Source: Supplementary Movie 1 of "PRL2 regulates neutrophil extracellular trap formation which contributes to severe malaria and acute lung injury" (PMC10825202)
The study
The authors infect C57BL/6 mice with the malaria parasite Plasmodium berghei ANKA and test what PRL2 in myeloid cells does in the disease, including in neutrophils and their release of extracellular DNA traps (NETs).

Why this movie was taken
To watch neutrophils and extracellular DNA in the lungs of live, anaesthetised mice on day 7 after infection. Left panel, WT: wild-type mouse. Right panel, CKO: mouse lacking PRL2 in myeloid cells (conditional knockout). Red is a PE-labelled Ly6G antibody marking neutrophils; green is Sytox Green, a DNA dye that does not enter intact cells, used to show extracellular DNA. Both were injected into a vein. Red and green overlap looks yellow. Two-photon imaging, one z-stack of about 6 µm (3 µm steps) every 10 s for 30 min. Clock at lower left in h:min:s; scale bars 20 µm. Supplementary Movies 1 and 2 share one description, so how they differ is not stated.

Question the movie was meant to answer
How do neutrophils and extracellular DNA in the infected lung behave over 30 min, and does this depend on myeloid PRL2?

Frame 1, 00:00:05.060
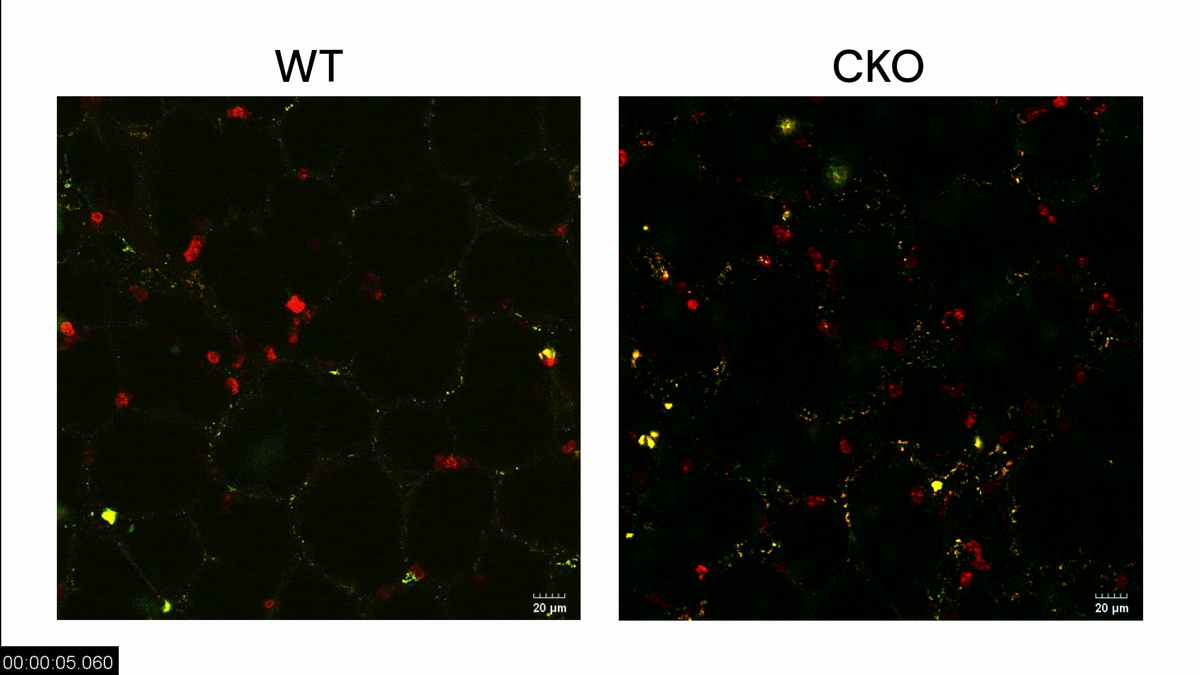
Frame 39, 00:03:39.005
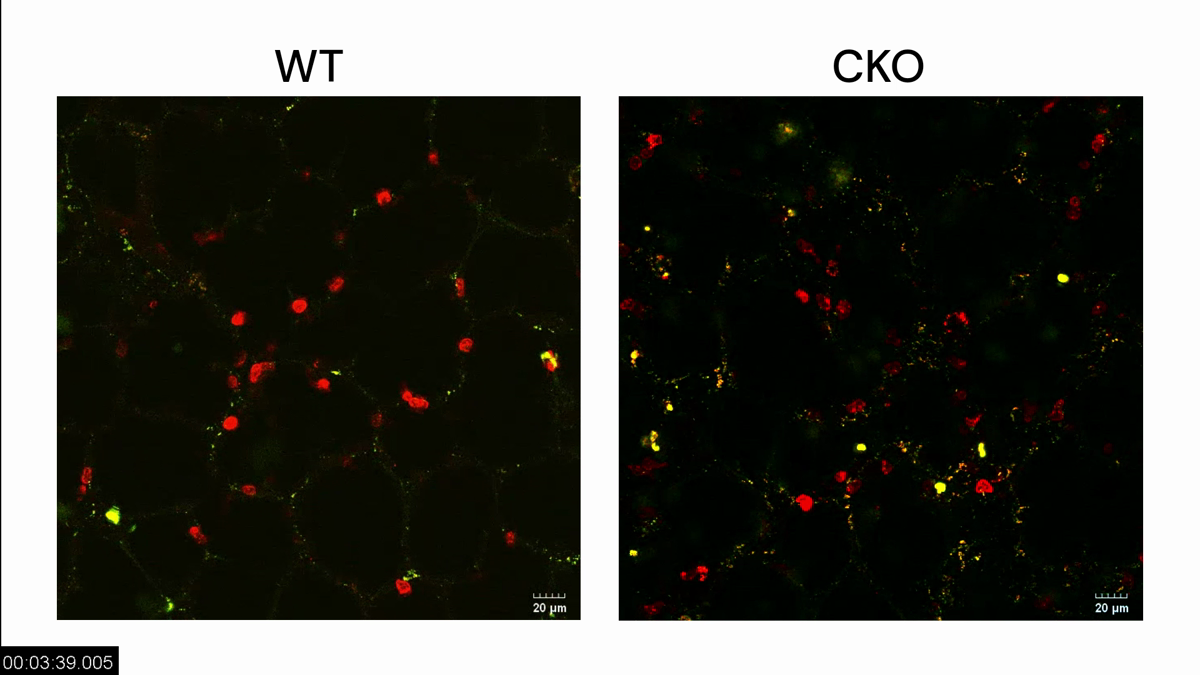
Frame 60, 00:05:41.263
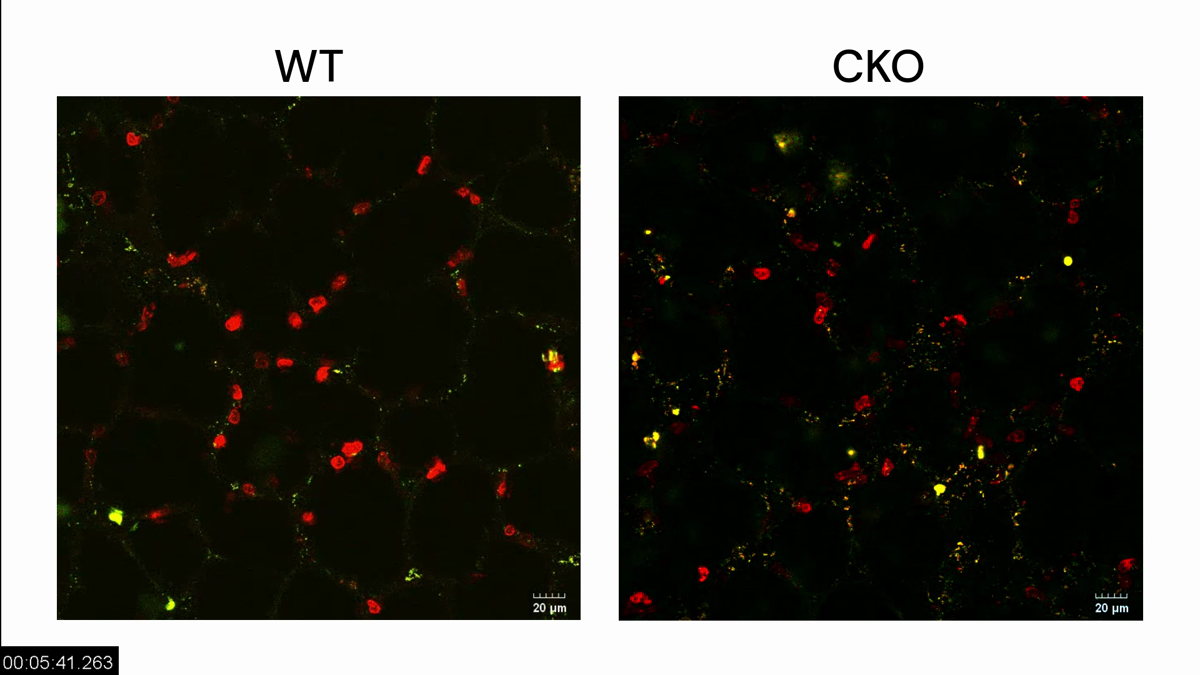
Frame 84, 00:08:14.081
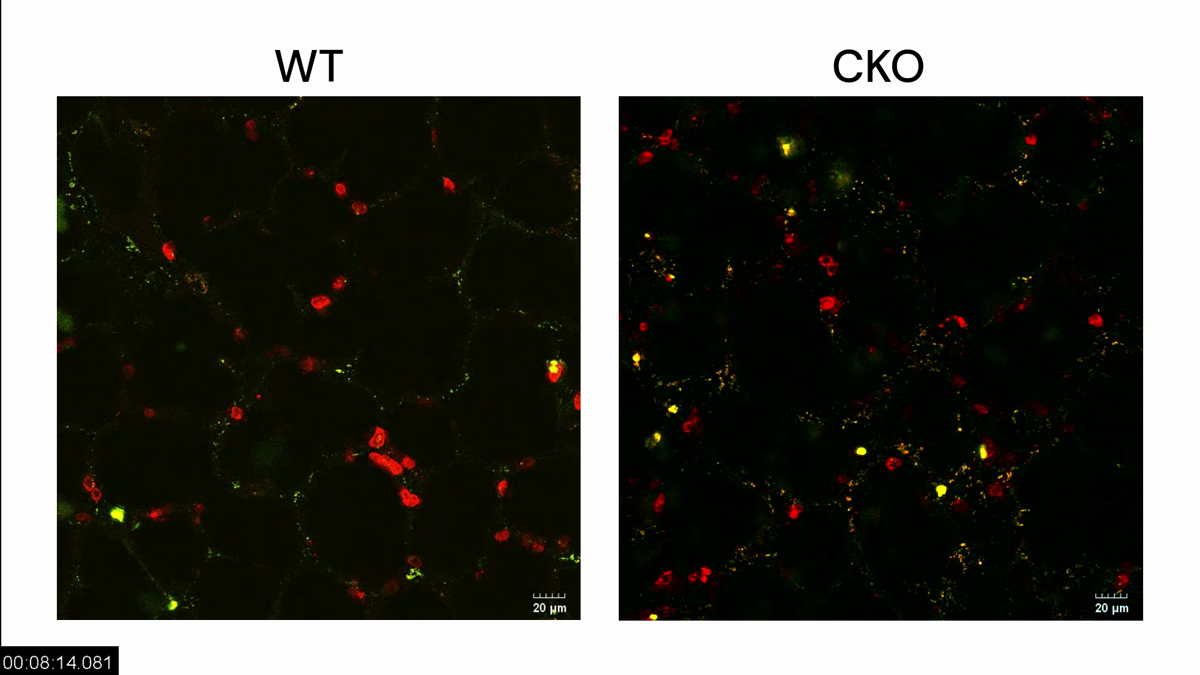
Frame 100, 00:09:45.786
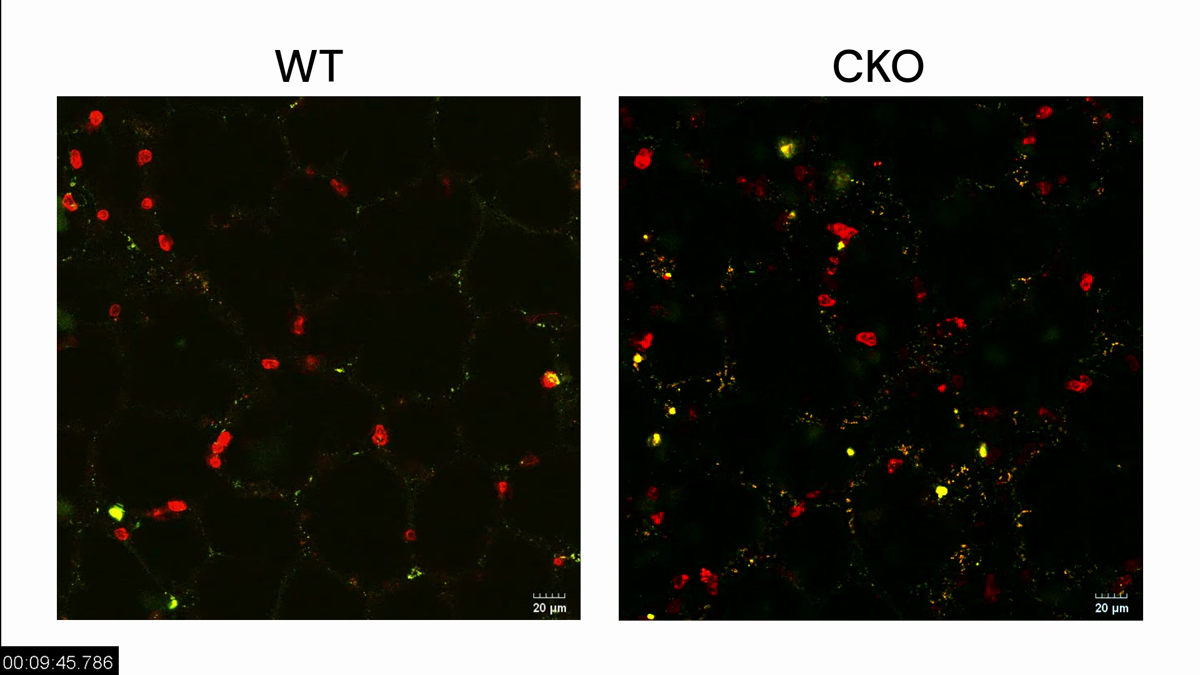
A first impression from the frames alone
A granular, double-positive, cell-sized body seems to creep toward a second granular body over 30 min. Seen: at the start the two bodies are well apart on a diagonal. By about frame 231 they lie nearly side by side, and stay so to the end. Read roughly from the contact sheets, the gap shrinks from about 40 µm to about 20 µm. The neighbour and the large lower bodies shift much less, so field drift does not explain all of it. The notes treated these bodies as stationary. Inference: steady movement of about 1 µm per min is too slow for flow or neutrophil passage. It would suit a crawling macrophage or monocyte loaded with DNA, pigment or autofluorescent material. If so, some double-positive 'NET' signal sits inside live phagocytes. Established: alveolar macrophages have been reported to crawl slowly in living lung.

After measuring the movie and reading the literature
Some "NET" spots creep like living cells
In the infected knockout lung, one cell-sized red-and-green body, of the two-colour kind the study scores as neutrophil DNA traps, crept about 34 micrometres through the tissue in 30 minutes while changing shape, but the movie cannot show whether it is a macrophage or a neutrophil.

The tests that would name the moving body, a macrophage label and an unstained channel, do not exist for this movie, and the one I could run, size, does not favour a macrophage.

The motion itself is real. The gap between the two bodies falls from 45 to about 22 µm. The tissue drifts by about 20 pixels, so I subtracted the motion of septal specks: the upper body moves 34 µm net (30 µm with a second set of references) while its neighbour moves 0.7 µm. No step exceeds 2 µm, which excludes drift and makes exchange of objects very unlikely. The body also draws together from a loose granular patch into a bright compact mass and loosens again; some of that could be focus.

Such movement belongs to a minority. Tracking every lasting double-positive body by one rule, 4 of 24 in six knockout fields moved more than 12 µm, one of them borderline; the other 20 did not. In six wild-type fields it was 0 of 4, too few to compare genotypes, and one of those fields could not be registered. The rule missed one body in CKO5 that moved about 25 µm by manual tracking, and the CKO3 mover broke up along its way.

My best explanation for the main body, at about 55%, is a crawling macrophage or monocyte-derived phagocyte. Its speed, about 1.1 µm/min, is near that of labelled alveolar macrophages in living mouse lung, 0.5-1 µm/min (PMC12594175), and by eye it is granular without the neutrophils' red rim. Against this, at matched thresholds it is no larger than many neutrophils: 7.1-8.1 µm against a range of 3.7-9.6. A leaky neutrophil that still crawls therefore remains a serious rival at 30%. Passive debris is less likely, because the body made one of its larger early moves with almost no neutrophil signal near it.

The contents stay open. Red and green co-vary inside the body, but the colour ratio does not set it apart from a still body or fixed specks, so engulfed DNA, pigment and autofluorescence cannot be separated. The approach to the neighbour may be chance: one pair, with an indirect route.

The paper prints this field in Fig. 2c, where the approach is visible, but I found no description of it, nor in Supplementary Fig. 3, which shows the other mice. It plots Ly6G+SG+ cells as its live measure. Slow macrophage crawling is known; what is left as new is that a few bodies of the kind read as NETs in malaria lung move. Labelled macrophages and an unstained infected mouse would settle it.

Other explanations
1. Dying or membrane-leaky neutrophil that still crawls: about 30%. For: expected to be Ly6G and Sytox positive; size at matched thresholds fits (A at the 64th-75th percentile of neutrophils). Against: granular, no red ring by eye, slow and persistent.
2. Extracellular NET clump or debris moved by fluid or dragged by neutrophils: about 10%. For: neutrophils lie near it after about 15 min; CKO3's body breaks up. Against: A moved about 8 µm at 3-6 min with red-only area of 1 µm² within 20 µm; shape changes.
3. Tissue distortion or z-drift sliding an oblique structure through the plane: about 4%. Against: B moves 0.7 µm; A's 30-34 µm is far above the largest reference scatter (4.8 µm). Z-drift may explain some brightening.
4. One object replacing another: about 1%. No step above 2 µm.

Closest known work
Nearest: PMC12594175 (opened in passages): intravital mouse lung, PKH-labelled alveolar macrophages crawl at about 0.5-1 µm/min, with directed moves of about 10-20 µm. Same: speed and slow crawling in lung. Differs: labelled macrophages, inhaled particles, no malaria and no DNA dye. It cites Neupane et al., Cell 2020 (macrophages patrol within and between alveoli), not opened.
PMC7822748 (opened in passages): lung macrophages highly autofluorescent; super-resolution study, not in vivo.
PMC7977263 (opened in passages): macrophages engulf Sytox Green-labelled NETs; gout synovial fluid cells in culture.
PMC4102563 (listed in a check, not opened): leukocytes in brain vessels, same parasite model.
Left as new: slow movement of a minority (4 of 24) of double-positive bodies in malaria-infected knockout lung, in a data set where such signal is scored as NETs.

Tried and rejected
Drift as the whole cause: rejected.
Size as evidence for a macrophage: came out against. A low absolute green threshold gave A 13.4-17.1 µm and B 16.2-18.9 µm against neutrophils 8.0 µm, but also 12.8-15.2 µm for the small still body, so glow inflates it. With thresholds relative to each object's own peak A is within the neutrophil range; B at a quarter of peak is 12.6-13.3 µm, above 91-92% of neutrophils.
Attraction of A to B: not supported; one pair, indirect route.
Neutrophil swarm around A: 39 µm² red-only area at 21-24 min, but B reached 81 and the random 95th percentile reaches 53 µm².
Colour ratio to identify contents: not separating.
First Movie 2 screen: whole-panel registration was poor; replaced by local references and the census. In a check the two CKO5 tracks merged, so they count as one; the census then lost that body. Census reference scatter is large in some panels (maximum 26.7 µm in CKO3, 11.3 in CKO4), mainly weakening small displacements; the CKO3 and CKO4 values agree with a check.

